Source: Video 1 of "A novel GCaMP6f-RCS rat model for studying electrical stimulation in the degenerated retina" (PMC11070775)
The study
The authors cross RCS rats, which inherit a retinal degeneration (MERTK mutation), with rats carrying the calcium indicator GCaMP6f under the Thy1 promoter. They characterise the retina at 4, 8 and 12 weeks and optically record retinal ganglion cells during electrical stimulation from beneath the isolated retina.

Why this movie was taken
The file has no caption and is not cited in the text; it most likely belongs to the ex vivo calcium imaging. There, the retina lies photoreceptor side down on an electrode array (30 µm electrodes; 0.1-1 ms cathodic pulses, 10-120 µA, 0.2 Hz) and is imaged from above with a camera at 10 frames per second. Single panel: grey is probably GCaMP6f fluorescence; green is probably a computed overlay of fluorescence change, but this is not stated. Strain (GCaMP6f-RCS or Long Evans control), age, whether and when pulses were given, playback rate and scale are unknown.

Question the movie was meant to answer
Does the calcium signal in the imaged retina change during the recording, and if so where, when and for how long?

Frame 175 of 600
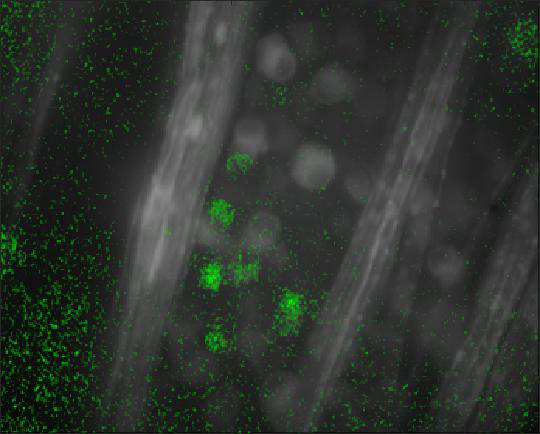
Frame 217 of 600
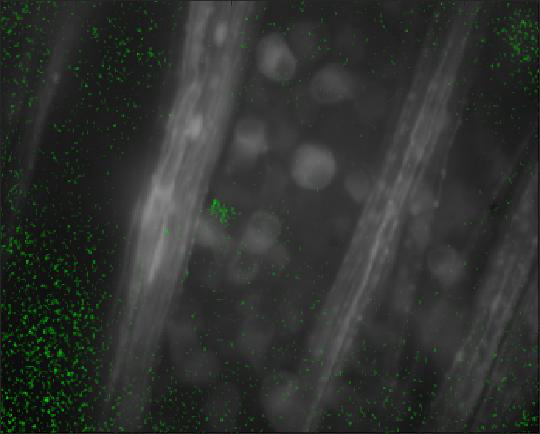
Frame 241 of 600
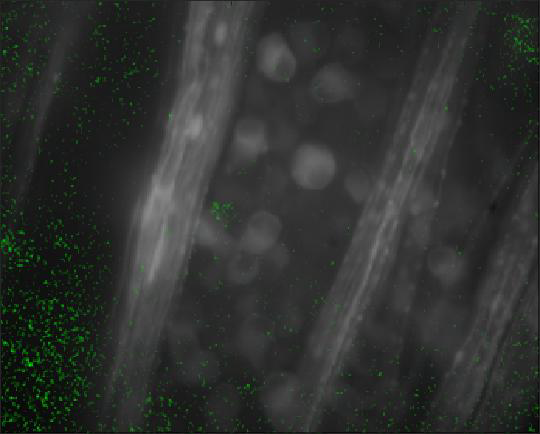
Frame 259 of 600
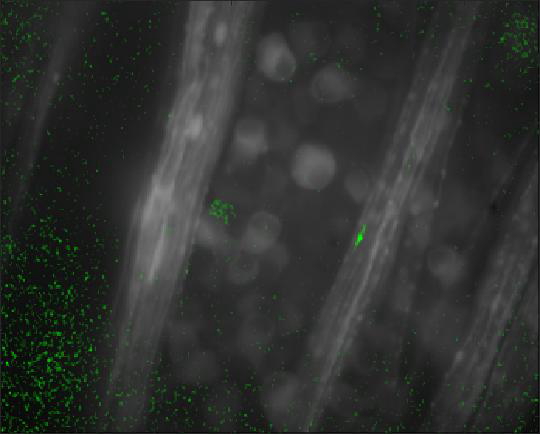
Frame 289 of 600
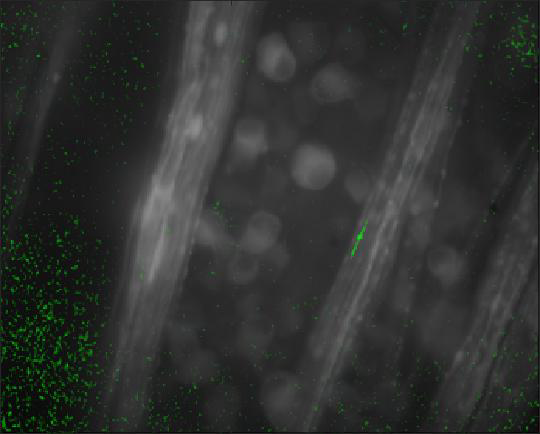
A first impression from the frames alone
One ganglion cell switches from a 1-2 s to a more than 3 s calcium response when stimulation steps up, then hardly lengthens at the next step. Seen: at the labels 168, 218 and 268 this cell clears in about 1-2 s. From 318 it stays raised for over 3 s after every label, and the kymograph shows the same broad, smoothly tapering tail each time. The step at 468 recruits far more tissue, yet this cell's duration rises only to about 3.7 s. Neighbours in the same field clear earlier. Inference: the cell may cross a threshold into prolonged firing (intrinsic plateau, persistent inward current or sustained bipolar input), or a heavy load may saturate its calcium extrusion. A long tail would blur a prosthetic percept at higher pulse rates and may mark a ganglion cell type. Overlay saturation hides peak size, so slow clearance of a much larger peak is the main alternative.

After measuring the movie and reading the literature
A bigger calcium response takes longer to fade
When electrical pulses under an isolated rat retina step up, one nerve cell's calcium glow lasts about two to three seconds instead of under one, but neighbouring cells lengthen too and one fixed fading curve, simply made taller, fits every pulse, so no switch in the cell's behaviour is needed.

Two limits first. The overlay clips, so no peak can be read, and no spikes were recorded: whether this cell fires longer cannot be tested here. The test that could be run, a fixed recovery shape with only its height changing, came out against a switch.

The soma picked by the first reader does last longer when the current steps up. Its half-level time goes from 4-7 frames to about 19 at label 318, then to about 22 at 468, consistently in 9 of 9 responding pulses. Its late fall, below clipping, also lengthens, from 3.6 to 8.7 frames, and then stays at 8.2.

It is not alone. Of seven sites measured, five lengthen on two independent measures and two do not; only three, including this cell, separate without overlap between pulses. In Video 2 the same criterion is met in 2 of 8 sites, and in Video 3 in 0 of 4, the latter from single pulses. Video 2's site medians do not lengthen. So this is neither a single-cell oddity nor a general rule.

Unequal late-fall times rule out a single exponential, the worst fit in 4 of 4 cells. They do not show that recovery changed. One two-phase shape per cell, with only height and a display cut-off free, fits this cell better than a separate time constant for each step (BIC -1460 against -1408), is best in 3 of 4 cells, and is nearly tied in the fourth. For this cell the fitted heights rise about 2.7-fold and then 1.17-fold. A long response that hardly lengthens again is what that gives.

Against this reading: for cell T the fitted heights rise far more steeply than Fig. 7B, probably the same cell, shows. The fitted heights are therefore not amplitudes to rely on, and real slowing under a larger load keeps some probability.

The source paper plots a neighbour's trace, with steep growth and visibly longer tails at 15-20 uA, but the passages read do not discuss decay. Nearest, PMC10604554 links smaller calcium amplitude to shorter decay in stimulated rd1 ganglion cells, though not for every electrode arrangement. What remains new is one rat GCaMP6f example. What the slow phase is, clearance, indicator or spikes, is untested. The authors' raw fluorescence for this soma would decide between a fixed and a changing recovery; electrical recording during the tail would decide about firing.

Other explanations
1. Single exponential, taller peak (first reader's refuter): about 3%. Worst fit in 4 of 4 cells; unequal 50-to-10% times.
2. Recovery really slows with load (extrusion saturation or indicator nonlinearity): about 15%. Step-specific time constants fit less well than the fixed two-phase shape in S, P, L and marginally better in T. Not excluded.
3. Threshold into prolonged firing, plateau or sustained input: about 7%. For: abrupt, reproducible in 6 of 6 later pulses. Against: at least two neighbours change too, smooth fall, not required by the fits. The clipped first ~1.2 s and the lack of spikes leave it untested.
4. Display, drift, bleaching, neighbour glow: about 5%. Leftward surround is near zero by +8 frames while S remains clipped; the jump is between consecutive pulses. Display clipping does make peak size invisible and helps create the impression of a switch.

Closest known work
Nearest, opened: PMC10604554. Subretinal stimulation, rd1 mouse ganglion cells, OGB-1: decay time was 'naturally smaller' for the polarity giving smaller calcium amplitudes. Same: amplitude-linked decay in stimulated degenerated retina. Differs: mouse, dye, polarity instead of current steps; within cathodic pulses, the near configuration gave large amplitudes with faster decay, so the link is not universal. What is left as new: only the per-cell current-step example in rat GCaMP6f.
Opened, supporting: PMC6801571, rat SCN neurons, separate fast and slow somatic calcium decay, slow phase linked to mitochondria, K+ stimulation. PMC5138832, GCaMP6 signal decay rates 1-5 per s at 20 C. PMC11452489, plateau events dominate optical calcium transients in cultured neurons, which supports rival 3.
Abstracts only: PMC8060029, PMC6243018.

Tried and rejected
My first-draft argument that 50-to-10% times prove recovery itself slowed: too strong; it excludes a memoryless fall, not a fixed two-phase one, which fits. My first-draft prediction of +3.2 frames from a 7.4-frame constant and Fig. 7B ratios: withdrawn, because 7.4 is a display log-slope that ignores the cut-off; the step-specific fit gives about 18 frames, which would predict about 8, against 3.0 measured. Video 2 site (x257,y221), first offered as a repeat: area slows, centre does not (6.8, 7.2, 6.6, 7.4), so not counted. Halo as peak proxy: contaminated by early neuropil glow. Digitising Fig. 7B in code: file not available.

